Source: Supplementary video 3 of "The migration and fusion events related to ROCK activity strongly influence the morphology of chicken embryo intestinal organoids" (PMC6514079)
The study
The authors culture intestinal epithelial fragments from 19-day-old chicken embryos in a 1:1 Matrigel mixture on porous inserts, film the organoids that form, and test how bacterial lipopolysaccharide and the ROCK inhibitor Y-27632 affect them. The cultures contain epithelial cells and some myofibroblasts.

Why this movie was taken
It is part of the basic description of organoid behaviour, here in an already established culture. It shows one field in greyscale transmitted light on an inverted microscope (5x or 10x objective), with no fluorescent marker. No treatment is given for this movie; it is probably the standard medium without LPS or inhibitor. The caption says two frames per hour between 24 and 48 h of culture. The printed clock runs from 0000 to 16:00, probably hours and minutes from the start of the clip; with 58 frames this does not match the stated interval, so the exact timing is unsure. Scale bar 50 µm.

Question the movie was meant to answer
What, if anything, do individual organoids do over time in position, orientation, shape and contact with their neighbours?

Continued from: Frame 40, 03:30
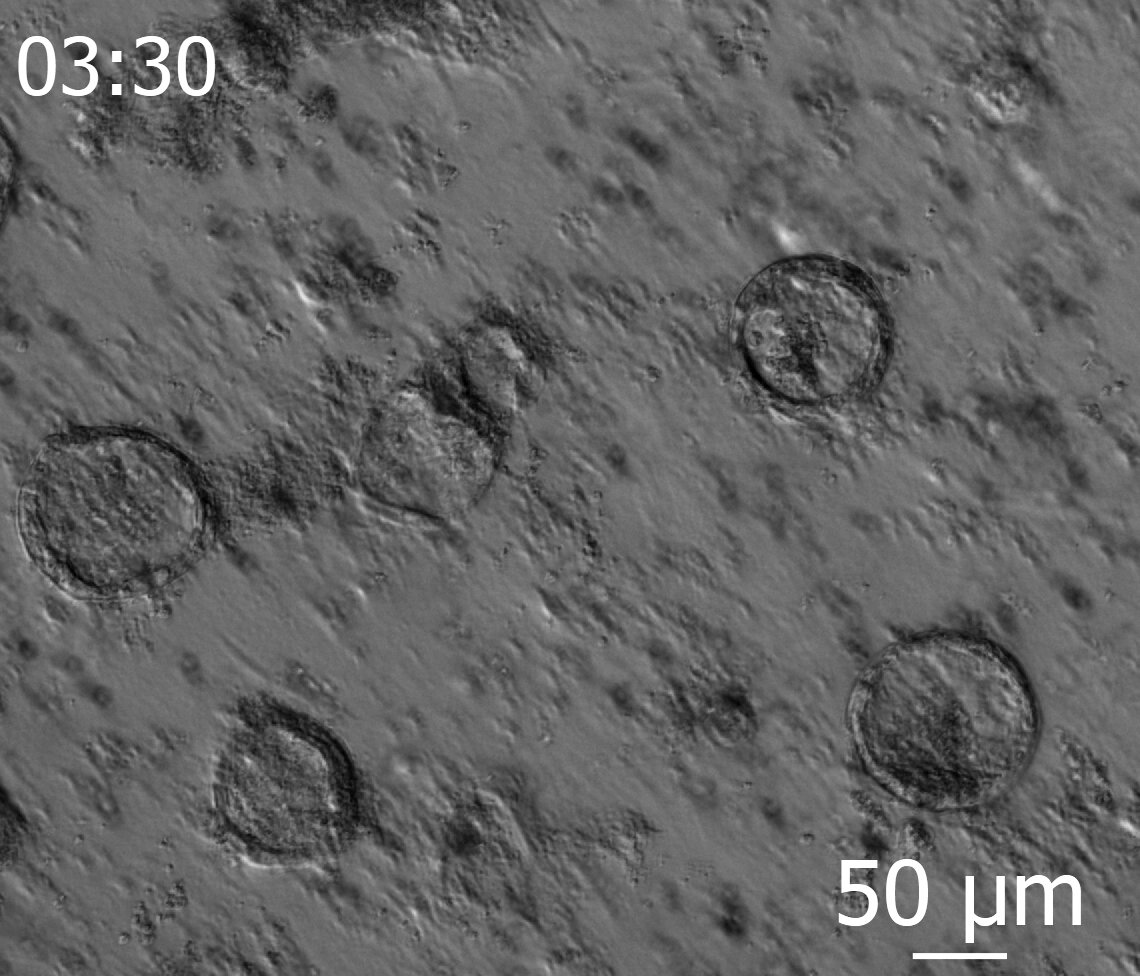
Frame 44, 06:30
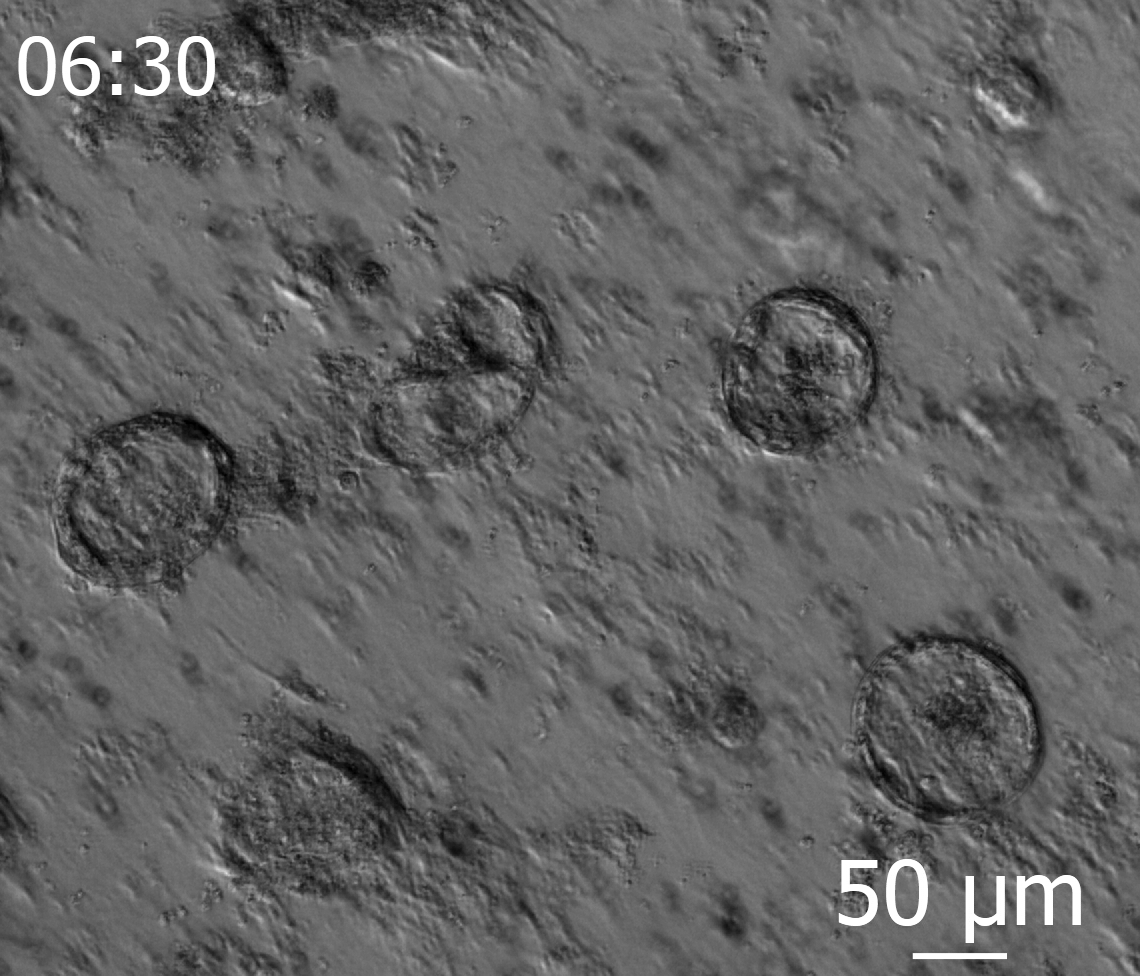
The repeatedly collapsing organoid now alternates between compact and slack, so its wall still contracts but apparently cannot keep a lasting seal. The rounded mass turns angular and ragged by 04:30, regains a smooth curved wall at 05:00–05:30, then loses it again by 06:30, spreading to about 100 µm with one flank drawn toward the dark core left by its small neighbour. Actomyosin tension and brief junction repair probably round it, and renewed leakage or pulling by attached cells undoes this. Return within an hour argues against death of the whole organoid.

The touching cysts adjust to each other: the smaller partner expands into a clear rounded compartment while the larger one shrinks, and by 06:30 they fit into a figure-eight whose outer contour runs nearly continuously past one sharp partition. This suggests tighter adhesion, possibly an early step toward fusion, but no opening joins the lumens; fluid transfer is only a guess.

The organoid beyond the pair moves about 20 µm, stretching to a wide oval at 05:00, bulging, then indenting on one side, so its wall is loaded unevenly. The formerly squarish organoid narrows from about 104 to 97 µm as its wall thickens, probably losing some fluid. The fourth large organoid stays inflated and nearly stationary, its clump still wandering.

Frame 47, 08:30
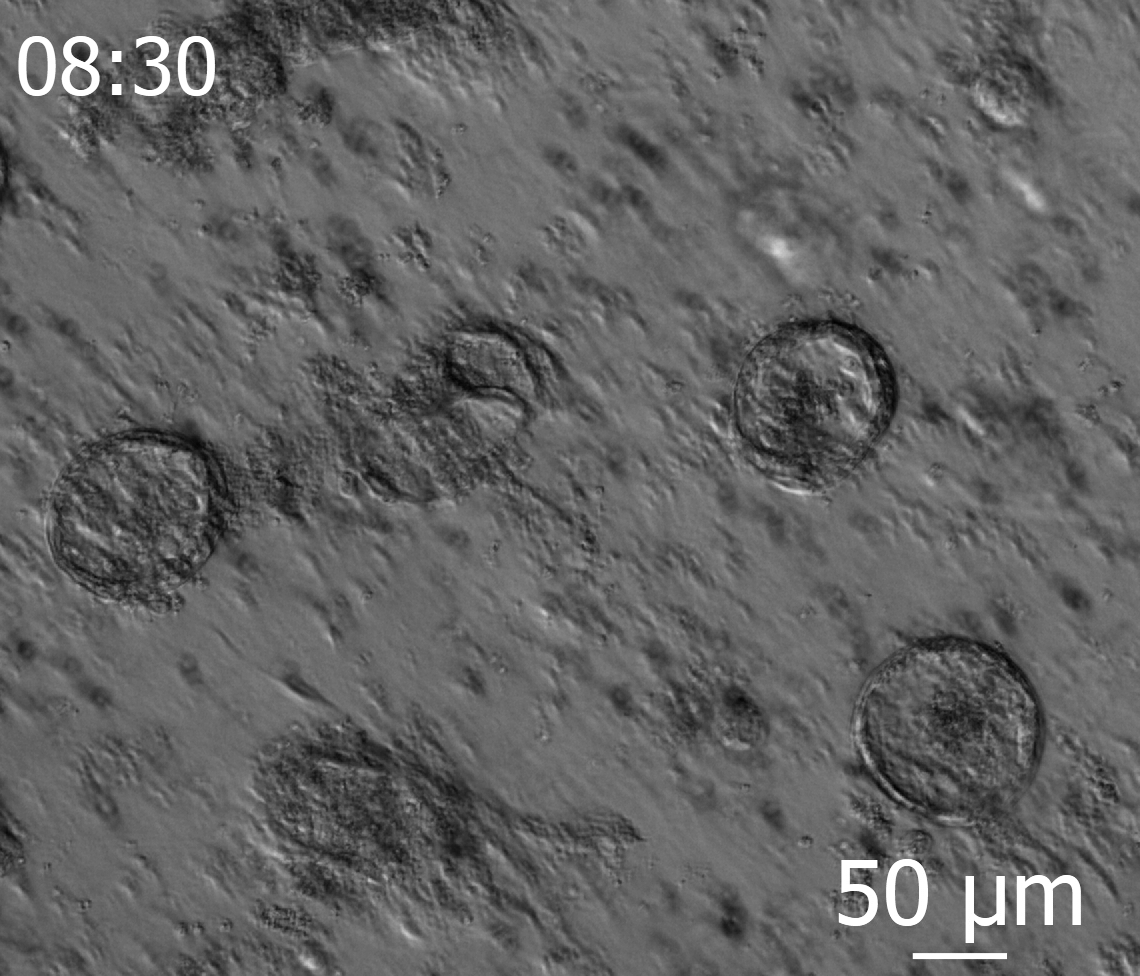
The touching pair changes its internal border without opening it, which weakens the earlier suggestion of an early fusion step. The roughly straight partition of 06:30–07:00 becomes a sharp arch by 08:00, with the larger partner bulging into the smaller one. Higher pressure or a stiffer wall on that side would do this. By 08:30, though, the larger partner keeps only a clear pocket against the arch; the rest turns granular and loses its crisp outline, so it is probably leaking or folding. A thin line now runs away from it, perhaps tensed matrix or a cell process.

The repeatedly collapsing organoid regains part of a smooth rim at 08:00, then loses it and spreads. It shifts about 25 µm toward the dark core and strands left by its small neighbour, and its edge tapers into them, so the two remnants now touch. Cells probably crawl or are pulled that way.

The organoid beyond the pair smooths out its indentation and moves about 20 µm, consistent with pressure rounding an evenly tensed wall. The fourth large organoid stays in place while its clump wanders.

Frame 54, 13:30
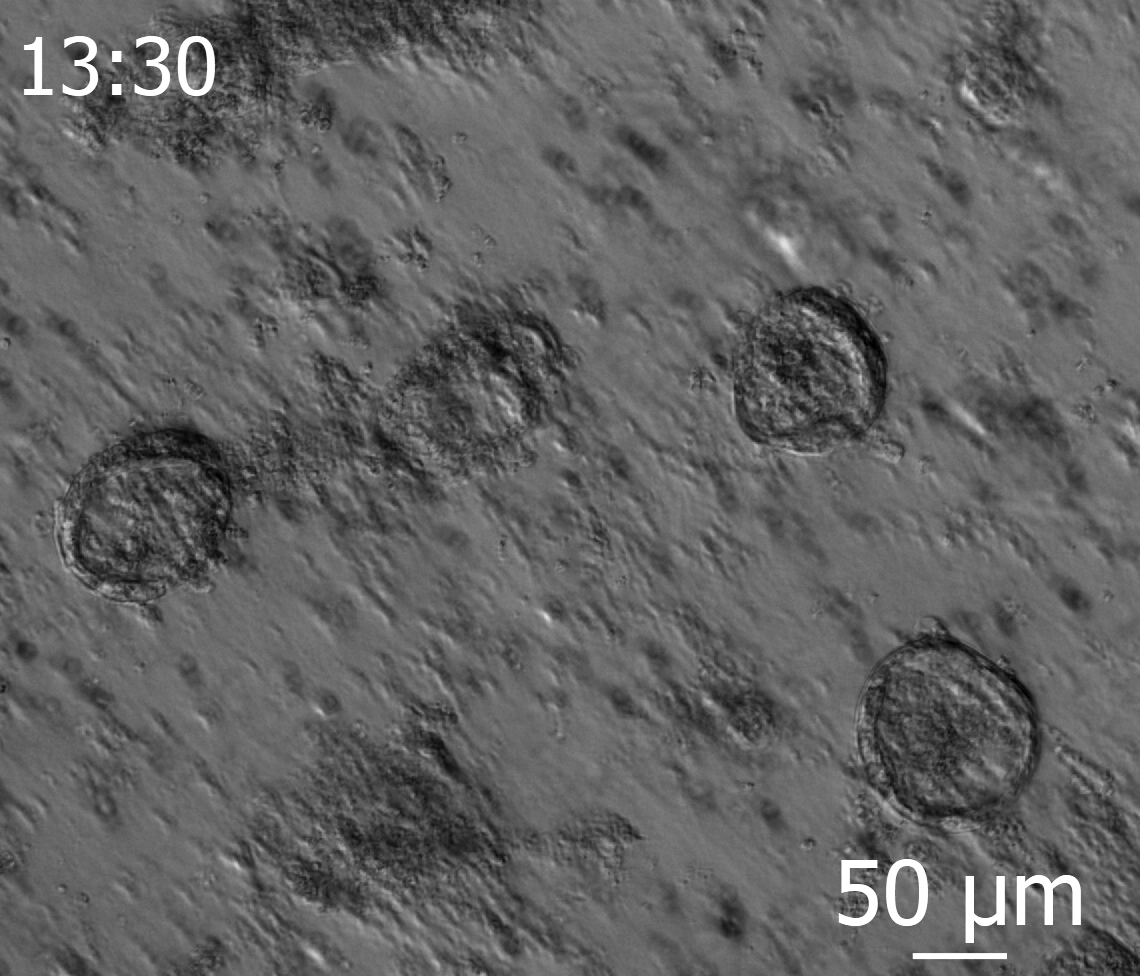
The touching pair stays divided while the smaller partner is flattened. The sharp arch still caps the larger partner's clear pocket at 10:30. At 11:30–12:00 one outer contour runs past both partners and the border dims, which could pass for fusion, but by 12:30 a curved double line again separates a shallow lens from the pocket. The shared wall therefore probably persisted and was hidden by tilt or overlap. In fusing organoids an opening joins the lumens and widens until one cell layer remains (PMC7903752); no such opening shows here. By 13:30 the larger partner is mostly granular with a small clear pocket, as leakage or contraction would produce.

The repeatedly collapsing organoid shows a partial inner rim once more at 09:00–10:30. From 11:30 it has none and spreads into a loose patch that takes in the dark core of its former neighbour, with streaks fanning out at the edge. Recovery appears to be failing, through cell spreading or death.

The organoid beyond the pair moves nearly 20 µm, becoming pointed, then cornered, then indented with a thick flank. The organoid on the pair's other side shows a thicker wall around a reduced lumen by 13:30. Both probably lost fluid or contracted unevenly, while the fourth large organoid stays inflated.

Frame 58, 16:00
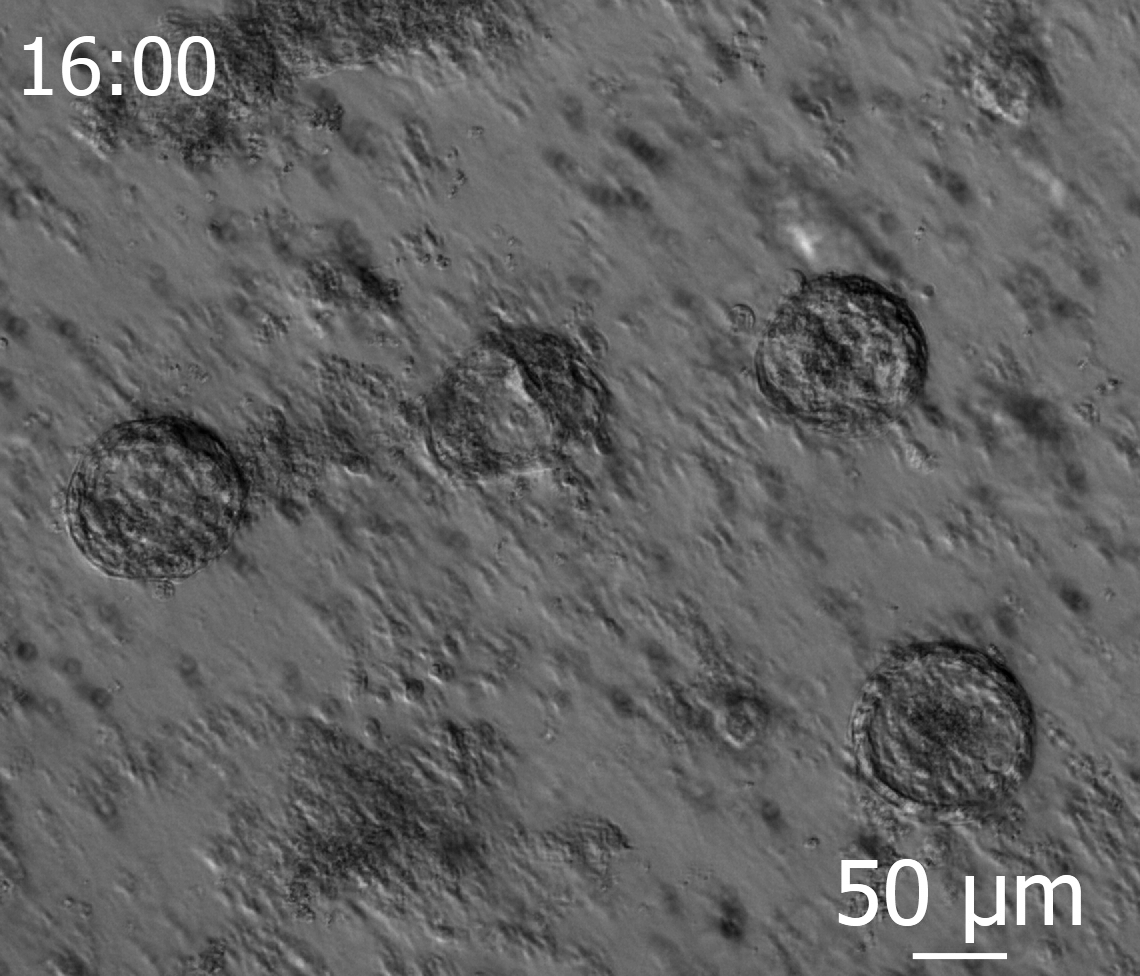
The organoids that kept a coherent wall are recovering their shape, while the repeatedly collapsing one is not. The organoid on the pair's other side regains a thin, rounded wall around a wide interior by 15:30–16:00. Its outer width barely changes, so its wall probably spread and thinned as fluid refilled the lumen. The organoid beyond the pair loses its indentation by 14:00, moves about 20 µm, and ends broader and flatter on one side, as uneven loading would produce. Round, cell-sized bodies lie just outside both walls, probably shed cells.

The pair draws into a compact body and shifts about 30 µm toward the organoid beyond it, mostly before 15:00, with a smooth rim along one flank by 15:30. From 14:00 a sharp edge separates a clear compartment from a dark granular cap. The cap lies where the smaller partner was, so it is probably that partner, collapsed and pressed flat against the refilling larger one, although one body with a folded side also fits.

The failed organoid remains a loose, rimless patch, through spreading or death. The fourth large organoid stays inflated and nearly stationary while its contents rearrange. Over the clip, organoids travel, deform, collapse, recover and meet; rotation is suggested but unproven, and lumen fusion is not seen.

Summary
Each organoid is an epithelial cyst whose size and shape probably reflect fluid secretion, junctional sealing, actomyosin tension and traction on the matrix. Between 0000 and 12:00, the four large cysts widened from about 70–80 µm to 80–105 µm and became rounder, consistent with inflation, while smaller cysts collapsed or left focus. At 14:30–15:00 the formerly oval cyst lost its lumen. It partly rounded up several times (20:00, then 03:00, 05:30, 08:00 and 10:30 after the clock passed midnight), but from 11:30 it spread into a rimless patch over the remnant of its small neighbour, probably because repair failed. A travelling cyst met the central oval cyst around 22:30–23:30. The two formed a figure-eight by 06:30, kept an arched border that was visible again at 12:30, and ended as a compact, divided body. The other three large organoids deformed and partly recovered; at 16:00 they were still coherent and about 90–100 µm wide. Read as hours, the clock gives roughly 40 h. A companion film with the same frame spacing has a clock that matches its stated 68 h, so this is probably right despite the caption.

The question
The movie answers this partly. Organoids clearly change position and shape while the surrounding granular matrix stays nearly fixed (compare 0000, 12:00 and second-day 06:30). Some cysts travel far (about 80 µm in five hours), but the three surviving large ones end within about 20 µm of where they began. Contact is well supported: the pair is separate at 20:00, shares a border at 01:00 and fits together at 06:30. Fusion is not supported: the border dims at 11:30–12:00 but is back at 12:30, and the body is divided at 16:00. In the companion film, by contrast, a partition opens and disappears under one unbroken outline. Orientation is the weakest point: one clump sweeps about 200° in one direction between 04:00 and 06:00, then its sense changes, and later wandering also fits tumbling contents.

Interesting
First, one organoid collapsed and repeatedly rounded up before failing. This could be junction rupture and resealing, with repair eventually exhausted; other organoids also collapse and re-expand (PMC7903752). The cycles are clear; the mechanism is a guess. Luminal dextran, a junction marker and a death dye would test it, with Y-27632 to test the role of contractility.

Second, the surviving organoids change from smooth, thin-walled cysts to coarsely textured ones. In two of them most of the change comes between about 16:00 and 24:00 on the first day, when round bodies also appear over the interior of one; the fourth large organoid changes less. The matrix grows no sharper, so a general focus shift is unlikely. Shed cells may be filling the lumen, as dead cells do in other chicken organoids (PMC6021282), or the wall may be crowding, folding or thickening. Confocal imaging of nuclei, F-actin and cleaved caspase-3 would separate these.

Third, the pair's border bent from straight (06:30–07:00) to arched (08:00), and the smaller partner later became a flat cap. This suggests unequal pressure or stiffness. Confidence is low to moderate. Puncturing one lumen with a laser and watching the border would test this; dye injected into one lumen would test fusion.

